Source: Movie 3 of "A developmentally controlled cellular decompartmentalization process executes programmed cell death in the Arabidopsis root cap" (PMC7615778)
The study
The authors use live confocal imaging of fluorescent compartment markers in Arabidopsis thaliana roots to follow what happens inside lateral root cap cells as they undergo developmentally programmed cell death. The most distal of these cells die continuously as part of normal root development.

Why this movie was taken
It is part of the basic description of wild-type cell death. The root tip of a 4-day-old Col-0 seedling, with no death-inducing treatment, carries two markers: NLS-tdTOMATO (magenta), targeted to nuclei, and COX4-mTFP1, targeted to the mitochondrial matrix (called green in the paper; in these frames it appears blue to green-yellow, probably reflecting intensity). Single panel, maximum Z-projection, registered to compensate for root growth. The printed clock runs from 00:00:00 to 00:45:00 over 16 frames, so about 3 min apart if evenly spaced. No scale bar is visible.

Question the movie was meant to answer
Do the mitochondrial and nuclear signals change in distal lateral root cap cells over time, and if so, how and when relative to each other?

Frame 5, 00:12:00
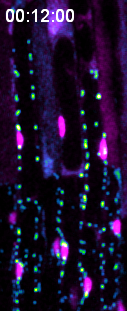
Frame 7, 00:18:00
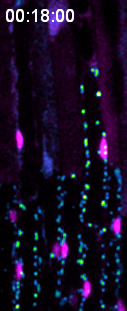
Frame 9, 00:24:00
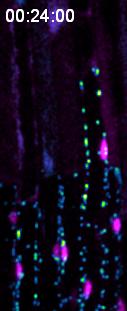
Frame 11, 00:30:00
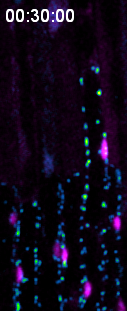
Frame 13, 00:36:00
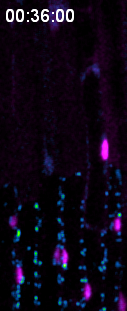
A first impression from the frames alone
Matrix mTFP1 is released across the whole cell within one interval, before the nucleus leaks. In all three cells COX4-mTFP1 puncta along both walls, at the cell ends and at the nuclear surface are replaced by a haze between consecutive frames (4 to 5, 6 to 7, 12 to 13), while the NLS-tdTOMATO nucleus is still compact. The nucleus is lost or strongly faded one or two frames later. Organelles spread along the full length of a long, vacuole-filled cell fail together within 3 min, without visible selective fading beforehand. This suggests a fast cell-wide signal or a collective threshold rather than independent organelle failures (inference). Whether a wave runs along the cell cannot be seen at this sampling.

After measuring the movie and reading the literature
Mitochondria empty just before the nucleus leaks
In three of three dying root cap cells, all 30 bright mitochondrial spots tracked were gone between one picture and the next, three minutes apart, and the nucleus leaked by the following picture; the source paper already reports this, and the movie cannot show how synchronous the mitochondria are.

Two limits come first. Frames are 3 min apart and the display is saturated, so the movie cannot test whether mitochondria in one cell fail in concert, and no inner-membrane marker shows how their contents leave.

What is seen is clear. As each of three outer root cap cells dies, its bright mitochondrial spots vanish between consecutive frames: 7 to 0, 11 to 0 and 12 to 0, or 30 of 30 spots in 3 of 3 cells, at three different times. Living cells below only fade gradually, which rules out bleaching or focus. In all three, the nuclear signal holds in that frame and falls at the next, so the lag is between 0 and 6 min.

Several measurements temper the first reader's wording. The haze is dim and absent from one wall segment, so it is not "across the whole cell". Weak spots, about a fifteenth as bright in the display, persist at the old sites in two of three cells and are not a compression ghost; release may be incomplete, or cytoplasm may be thicker there. One spot in the middle cell weakened a frame early, and red signal rises slightly at the ends of two cells in the release frame, so nuclear leakage might already be beginning.

In the one dying smb-3 cell measured, spots remain while nuclear protein fills the cell, matching the paper's claim that SMB is needed for orderly release. That line uses another promoter, and neighbouring spots may be included.

The observation is the paper's own. The text reports abrupt loss of foci with a cytosolic rise, on average 3 min before nuclear leakage; Figure 1D-F shows it, Figure 1I plots 27 cells and Figure 8 draws it at -3 min. Supplementary Figure S1, with two more cells, could be read only by legend. A commentary and a review repeat the order.

What remains is the inference of a fast cell-wide signal or collective threshold. Calcium and pH change at about the same lag in other cells, making a shared trigger plausible, but the authors leave cause and consequence open. Independent failures within 3 min, or a wave, would look the same. Figure 1E even seems to catch one wall emptied and the other intact, although the walls may belong to two cells; none of the three movie cells shows such a state.

Verdict: confirmed in three cells, already published; the collective mechanism is untested.

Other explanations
1. Staggered or travelling release within 3 min, or independent failures (about 40% as a description of the within-cell pattern; not exclusive with matrix release). FOR: Figure 1E panel 2 looks mixed, right wall hazy with left-wall spots intact. AGAINST: no mixed frame in 3 of 3 movie cells, apart from one early-weakened spot. The two walls in 1E may be two cells.

2. mTFP1 dimmed or degraded in place, or incomplete release (about 12%). FOR: weak spots persist at old sites in 2 of 3 cells; haze is dim; acidification occurs about then. AGAINST: new haze at the nucleus and walls (Figure 1E-F); authors call the mTFP1 reporter pair pH-stable.

3. Nuclear leakage really starts together with release (about 15%; concerns order only). FOR: red rises early at the ends of 2 cells; a few of the paper's 27 cells lie at 0. AGAINST: nuclear signal falls only at the next frame in 3 of 3.

4. Import failure leaving unimported protein in the cytosol (about 3%). AGAINST: existing matrix protein would remain in spots (established knowledge).

5. Bleaching, focus or registration artefact (about 2%). AGAINST: steps confined to single cells at three times.

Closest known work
Nearest: PMC7615778 (source; passages and figures opened): same marker, event, order and lag, n=27. Left as new: nothing in the observation; only the untested question of synchrony within one cell.
PMC10980337 (opened in full): commentary repeating ion flux with mitochondrial leakage, then ER and nucleus.
PMC11530775 (passages opened): review, mitochondria break down first.
PMC3118178 (passages opened): lace plant; mitochondria stop streaming, then lose membrane potential; cyclosporin A prevents it. Potential dye, not matrix protein.
PMC4352766 (passages opened): animal cells; strong stimuli known to give rapid, synchronous, complete outer-membrane permeabilisation, but a minority can fail alone. Outer membrane, not matrix.

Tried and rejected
- Bleaching or focus: rejected, no matching step in living region or control nuclei.
- Front along the cell: wall thirds drop in the same frame in the left and right cells, the middle cell's segments are partly uninformative; this does not exclude a wave faster than 3 min.
- Fading before release: not testable with saturated peaks.
- Codec ghosting as source of residual spots: rejected (n=29).
- Small nuclear brightening at release (3-9%): too small in a saturated display.
- Immobile mitochondria before release: position matches 0.46-1.0 in doomed cells against 0.31-0.75 in living regions. Ranges overlap, chance levels are as high as 0.5 where only a few spots were present, living regions also become stiller late in the movie, and density differs. Not claimed.
- Supplementary Figure S1 images: could not be opened.
- Literature: no plant paper mapping release within a cell found in title/abstract searches.

